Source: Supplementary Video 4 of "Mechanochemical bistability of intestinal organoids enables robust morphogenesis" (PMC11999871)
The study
The authors grow mouse small-intestinal organoids, closed epithelial monolayers around a fluid-filled lumen with crypt and villus regions. They combine a physical model with drug and mechanical perturbations to ask how lumen volume and actomyosin forces relate to crypt shape.

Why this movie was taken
A live organoid at the early "bulged" stage (before crypt budding) was treated with 0.5 μM prostaglandin E2 (PGE), a compound the authors use to inflate the lumen, and recorded for about 1.5 h. It expresses Myh9-GFP, reporting non-muscle myosin II; the colour scale appears to run from dark/purple (low) to yellow (high). Full stacks were taken when a change in lumen volume was visually notable, so intervals may be uneven; 6 frames, printed clock 0 to 98 min. Two unlabelled panels: the left looks like a section through the middle; the right may be a projection or a surface view (not stated for this movie). Crypt and villus regions are not labelled. Scale bar 50 μm.

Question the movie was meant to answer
Does myosin level or distribution in the epithelium change during PGE treatment, and if so where and when?

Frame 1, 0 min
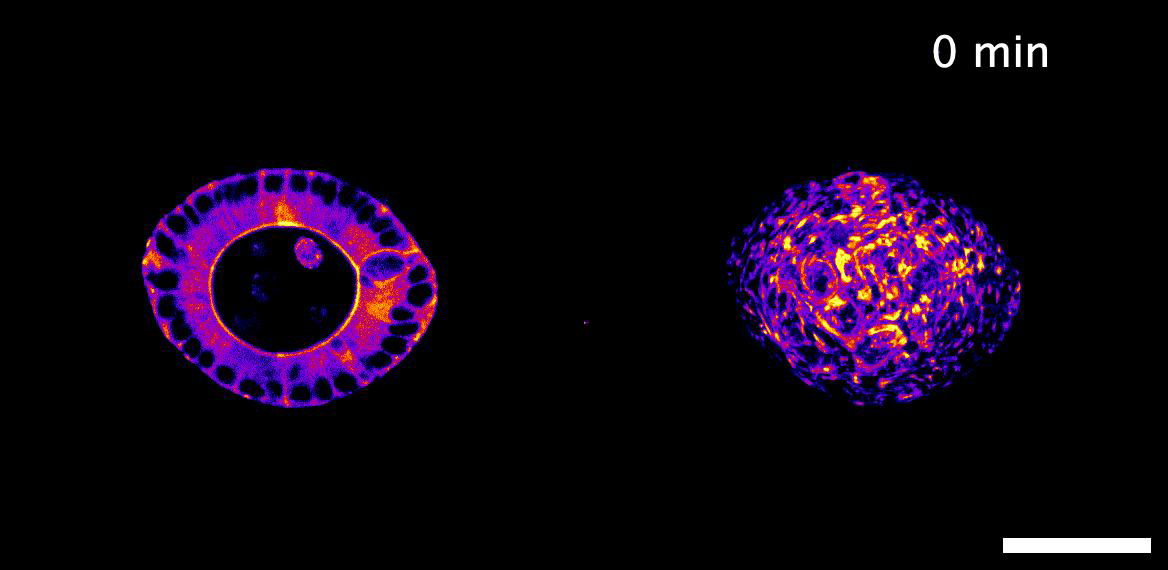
This organoid is a closed, single-layered intestinal epithelium whose apical face lines a fluid-filled lumen and whose basal face points outward. Its cells are tall (roughly 20 μm) and columnar, with myosin-excluding nuclei lined up basally. Non-muscle myosin II pulls on cortical actin. Apical contraction tends to narrow cell tops and resist lumen expansion, whereas basal contraction tends to narrow the outer face, so the balance between them helps set tissue curvature. In other intestinal preparations, PGE raises cAMP through EP receptors and drives chloride secretion through CFTR, with water following. The experiment asks whether myosin changes as such inflation stretches the wall.

At the start, the lumen is modest, about 50 μm across in an organoid about 100 μm long, and the epithelium is thick all round. Myosin forms a continuous, strong apical belt, with weaker cytoplasmic signal and discrete basal foci, many where neighbouring cells meet. Cytoplasmic level varies from cell to cell, and one pale oval cell near the lumen, with a myosin-rich border, may be dividing or secretory. The other view, probably the basal surface or a projection, shows a patchy meshwork with some ring-like outlines. A rounded body in the lumen is probably a shed cell. No bud is evident, consistent with the bulged stage; crypt identity cannot be assigned from this section alone.

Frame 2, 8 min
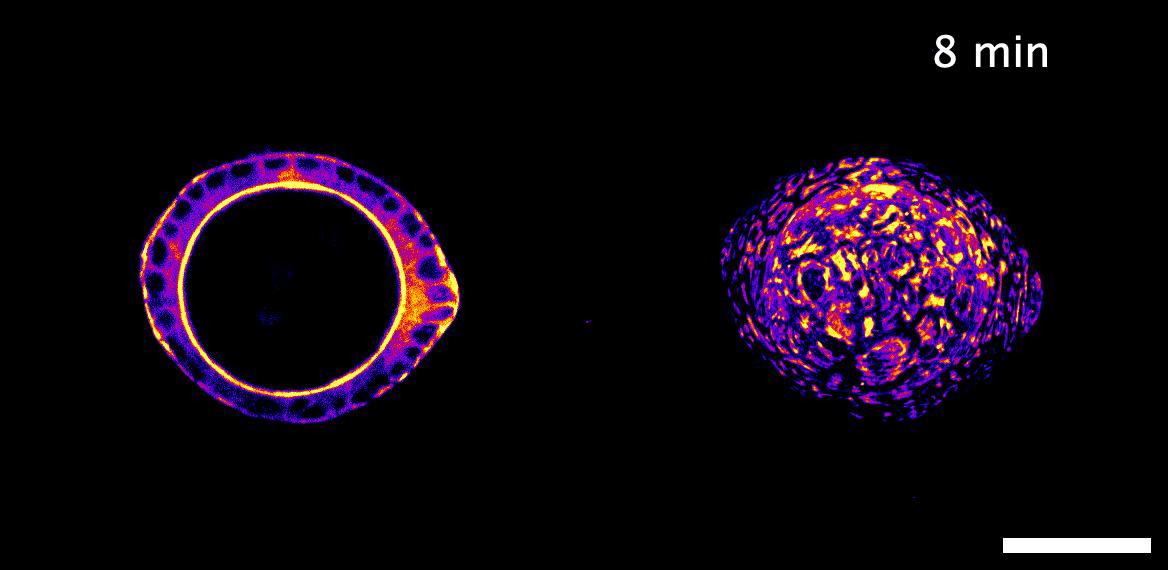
The PGE-treated epithelium is secreting fluid into its lumen faster than it leaves, probably through CFTR-dependent chloride secretion, which PGE drives in human intestinal organoids [PMC5101536], and the wall is being stretched. The lumen widens from about 50 to 75 μm while the organoid's outer length grows by less than a tenth. The columnar cells therefore shorten to roughly 10–15 μm over most of the wall, and several nuclei flatten. Treating the organoid as a sphere, tissue volume is about constant, so this is cell reshaping rather than growth.

The apical myosin belt becomes brighter and apparently thicker almost all round, although stretch alone should dilute it; it now reaches the top of the display, so the size of the rise cannot be read. Cytoplasmic signal falls across much of the thinned wall, so myosin is probably being recruited to the apical cortex, perhaps by tension; a focal shift or a direct effect of PGE could contribute. Basal myosin also rises, at the two ends of the organoid and in between in places, but not along the flank that has thinned most, where the cytoplasm is darkest. At one end the cells stay taller, about 18 μm, keep strong cytoplasmic myosin and protrude slightly. This stiffer or more contractile patch may be a future crypt, but that is a guess.

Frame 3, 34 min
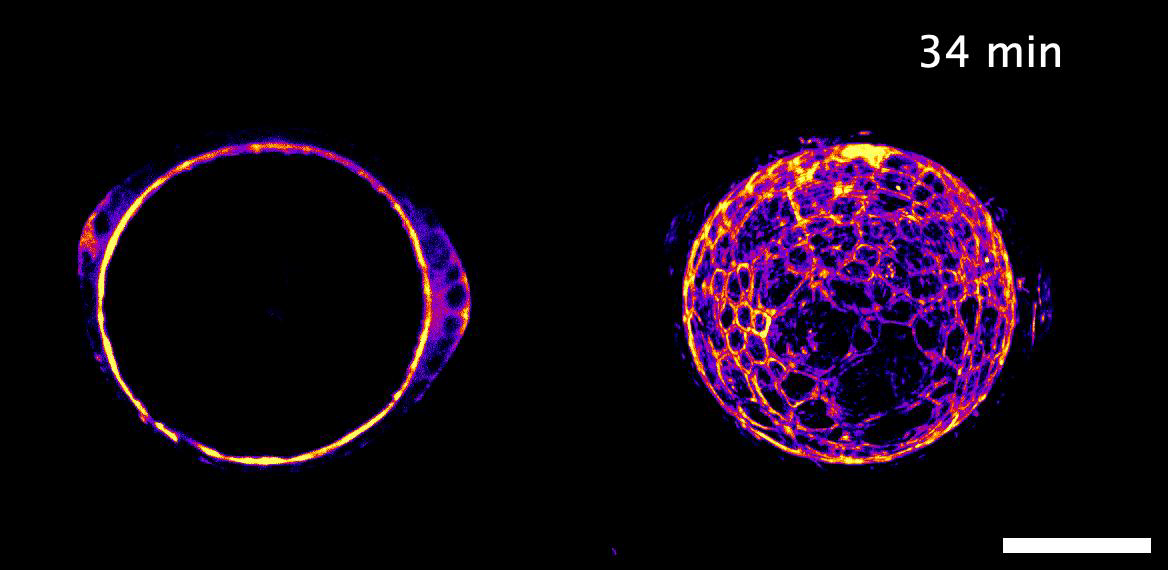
The PGE-treated organoid keeps pumping fluid inward: the lumen grows from about 75 to 110 μm across, roughly a threefold rise in volume if near-spherical, so apical area about doubles. Over most of the wall the columnar cells are stretched into a very thin sheet. Its one bright layer, about 3 μm thick, is mainly the apical belt; dim, broken basal signal lies just outside it in places, so the cells are probably about 5 μm tall, with cytoplasmic myosin too faint to show well.

Two opposite patches resist thinning. The earlier protruding cells remain about 14 μm tall with visible nuclei, but their cytoplasmic and basal myosin has dropped, so high myosin alone is unlikely to keep them tall. Their protrusion is now a shallow cap.

Apical myosin stays strong along parts of the wall but is dimmer elsewhere, and on one flank, within the side that was already thinnest at 8 min, the belt is broken into short overlapping pieces. The earlier nearly uniform enrichment has not held. The other view now shows polygonal, myosin-lined cell borders, probably junctional. Clusters of small cells beside very broad, myosin-poor ones suggest that weaker cells yield most, though stretch could itself dilute their myosin.

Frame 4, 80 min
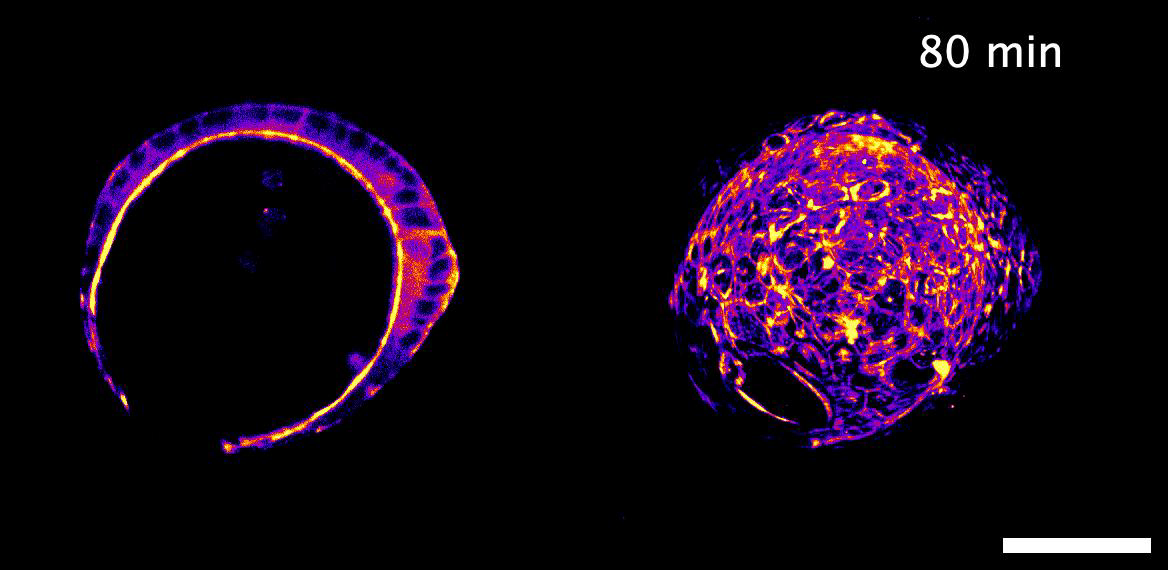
The inflated epithelium has probably ruptured and is recoiling. Both views show a gap at one thinned region, about 30–35 μm wide with free ends in the section, on the same flank where the belt was already broken at 34 min. A very thin, myosin-poor cell could mimic a hole, but pressure loss would also explain why the lumen has narrowed slightly, to about 100 μm, while cells opposite the gap have regained columns about 11–13 μm tall with visible nuclei. The crypt-like patch recovers to about 18–20 μm; wall beside the gap stays only about 3–4 μm thick, so the remaining stretch is concentrated there. The break's timing within these 46 min is unknown. In regenerating Hydra spheroids, fluid inflation likewise ends in tissue rupture and deflation once stretch passes a threshold [PMC8664257].

Apical myosin forms a bright continuous belt where the wall recoils, and the arc that was dimmest at 34 min brightens, but the belt is weak and uneven toward the gap. Cytoplasmic signal returns as cells thicken, strongest in the taller patch, which also regains basal signal. Myosin loss at 34 min was therefore at least partly reversible. Shrinking apical area could concentrate existing myosin without new recruitment, and contraction probably aids recoil. Myosin-rich segments border the hole, but one frame cannot show whether they form a contracting purse-string. Material in the lumen is probably shed cells.

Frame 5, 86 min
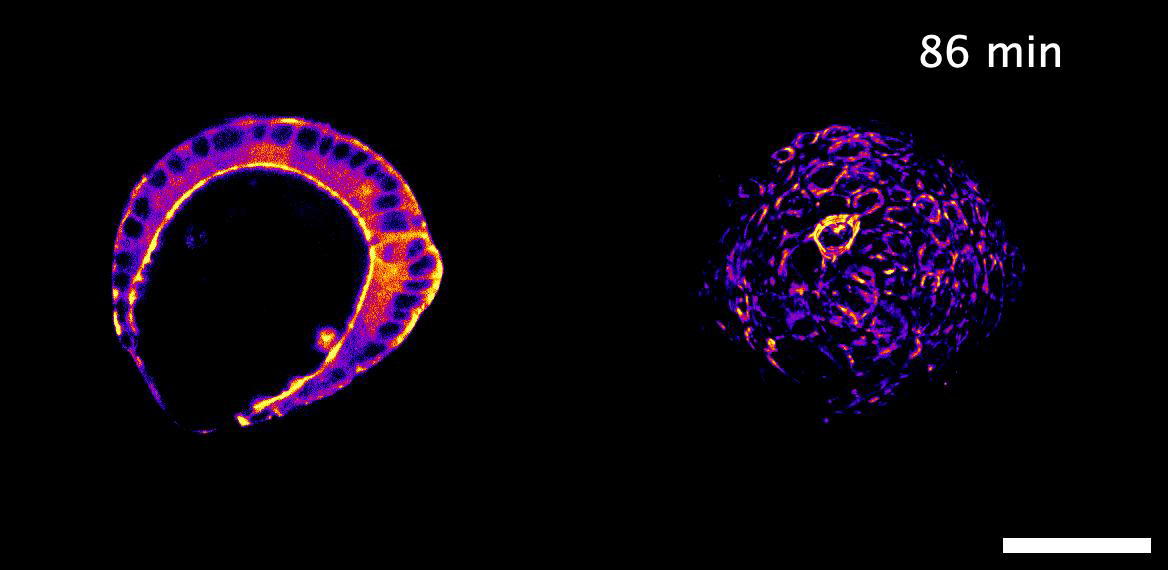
The organoid is deflating quickly as its wall recoils: in 6 min the lumen narrows from about 100 to 77 μm, losing roughly half its volume if near-ellipsoidal, which suggests a leak more than slowed secretion. Away from the gap most cells lengthen back into columns, from about 11–13 to 17–21 μm tall, with rounder, basally lined nuclei, so stretching has not stopped them recovering. Recovery fades toward the gap, where the flank is still under 10 μm and its apical belt is ruffled, as if the overstretched surface were buckling as load is released.

Apical myosin stays strong, while cytoplasmic signal rises widely and basal signal reappears along stretches of the outer face. As the apical area shrinks, some cortical myosin may return to the cytoplasm; recoil may be elastic, contractile or both.

A faint, interrupted thread now spans much of the gap, so my "free ends" at 80 min may have been joined by an extremely thin cell; partial resealing is also possible. The lumen tapers toward this weak spot, whose thicker margin carries bright myosin without a proven purse-string. A round body at the apical surface, already present at 80 min and now richer in myosin, is probably an extruding cell. The other view shows mainly fragmented outlines, probably at another depth, so it cannot confirm closure.

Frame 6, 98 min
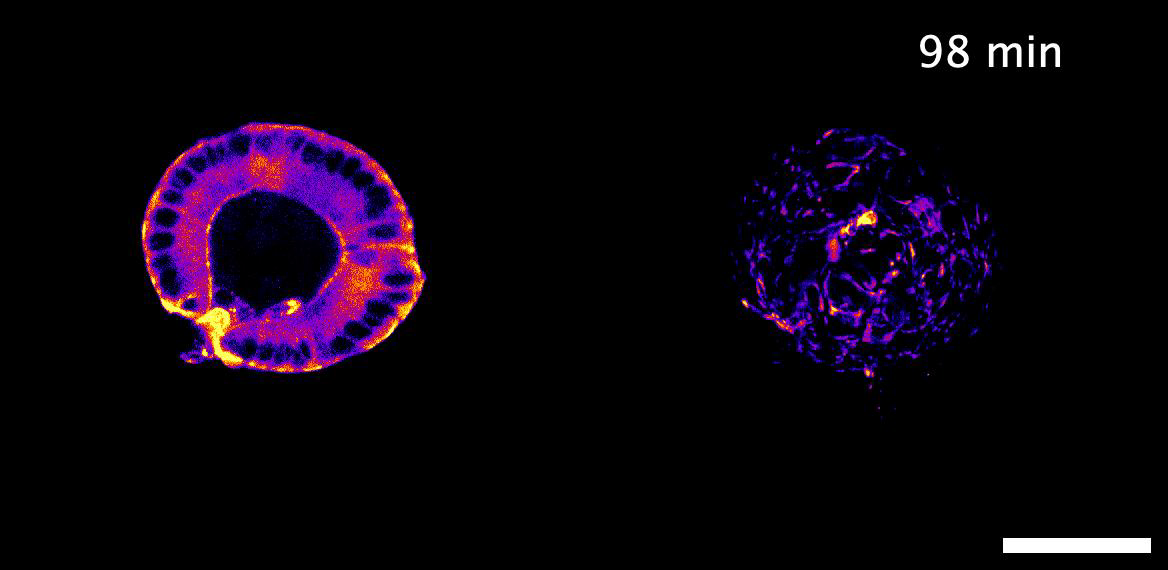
The organoid has collapsed back to nearly its starting size and its thin gap has drawn shut. The lumen narrows from about 77 to 45 μm, losing roughly four-fifths of its volume if near-spherical, while cells regain columns about 21–26 μm tall with basally lined nuclei. PGE is presumably still present, so leakage has outpaced any continuing secretion.

Apical myosin becomes thinner and dimmer although the apical area has shrunk severalfold, and it now falls below its 0 min level over much of the wall. The basal rim brightens, becomes nearly continuous and exceeds its 0 min level, whereas cytoplasmic signal is close to where it began; a general loss of brightness would not give this shift. This weakens my idea that area loss alone concentrated apical myosin; apical enrichment more likely follows stretch or tension, with myosin returning to cytoplasm and basal cortex on release. The crypt-like patch keeps high cytoplasmic and basal myosin but has not budded. It still holds a pale, myosin-bordered compartment near the lumen, as at 0, 80 and 86 min, which favours a persistent secretory cell over a dividing one.

At the former gap, an intense myosin plug spans the wall and continues along its basal edges, with cell fragments outside. Contractile closure and expulsion of the overstretched cell is likely, but a watertight seal is unproven.

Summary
The organoid is a closed epithelium whose shape reflects fluid pressure, wall stiffness and actomyosin tension. After PGE treatment, probably through the CFTR-dependent chloride secretion that PGE drives in human intestinal organoids [PMC5101536], the lumen widens from about 50 μm (0 min) to 75 μm (8 min) and 110 μm (34 min). Columnar cells about 20 μm tall flatten, in places to about 5 μm, while two patches resist. Apical myosin strengthens early, then becomes patchy at extreme stretch and breaks up on one thin flank.

By 80 min that same flank shows a gap or an extremely thin cell, and the lumen is slightly smaller. It then shrinks to about 77 μm (86 min) and 45 μm (98 min), most simply through leakage, though the leak itself is not seen. Cells away from the gap regain their columns first, and by 98 min the whole wall has, so most of its deformation is reversible. Apical myosin dims and basal myosin brightens as the lumen collapses, and a myosin-rich plug occupies the former gap. No crypt buds.

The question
The movie answers this partly. Myosin distribution clearly changes: the apical belt brightens almost all round while cytoplasmic signal falls across much of the wall, and basal signal rises at both ends (0 to 8 min). Apical signal is uneven at 34 min; at 80 min it is bright along the recoiling wall but weak toward the gap. At 98 min it is below its starting level over much of the wall, whereas the basal rim is above its own and cytoplasmic signal is near where it began. The protruding patch keeps comparatively high cytoplasmic myosin in most frames, but its crypt identity is unconfirmed.

Total myosin level is unresolved, because the apical belt reaches the top of the display at 8 min and in parts later, and cell thickness and focus vary. One organoid without a vehicle control cannot separate stretch from direct PGE signalling, and the probable rupture confounds the late frames.

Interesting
First, the wall fails where it was weakest: this flank is among the thinnest at 0 min, is thinnest and darkest at 8 min, is broken at 34 min and open at 80 min. Myosin then concentrates there (98 min). This could be contractile wound closure, or merely crumpled, extruding cells; I am moderately confident in closure. A budded LifeAct organoid from the same study, whose treatment is not stated in its caption, behaves similarly: it swells for an hour, shrinks within about 9 min with debris outside a thin spot in its wall, and has largely refilled by 87 min, so such a leak can reseal. Laser-puncturing inflated organoids with and without blebbistatin, with a luminal dye and rapid imaging, would test closure and sealing.

Second, apical enrichment appears with inflation and fades with collapse, even though apical area shrinks. Tension-dependent recruitment is plausible, and in MDCK domes cell stiffness and tension rise with apical area in a myosin-dependent way [PMC10690596]; confidence is moderate to low because extreme stretch gave patchy signal. Inflating by micropipette without PGE, adding PGE while blocking CFTR, and measuring myosin turnover by FRAP would separate tension from drug signalling.

Third, two regions, the protruding patch and a narrower one about a quarter-turn away, have high cytoplasmic myosin at 0 and 8 min, and similarly placed regions do at 86 and 98 min. A pale, myosin-bordered compartment near the lumen recurs in the patch at 0, 80, 86 and 98 min, suggesting the same cells return to the section. Persistent cell identity could set local mechanics, but the cells were not tracked continuously, so confidence is low to moderate. Tracking cells in full stacks, then staining for Paneth, stem and enterocyte markers, would test this.

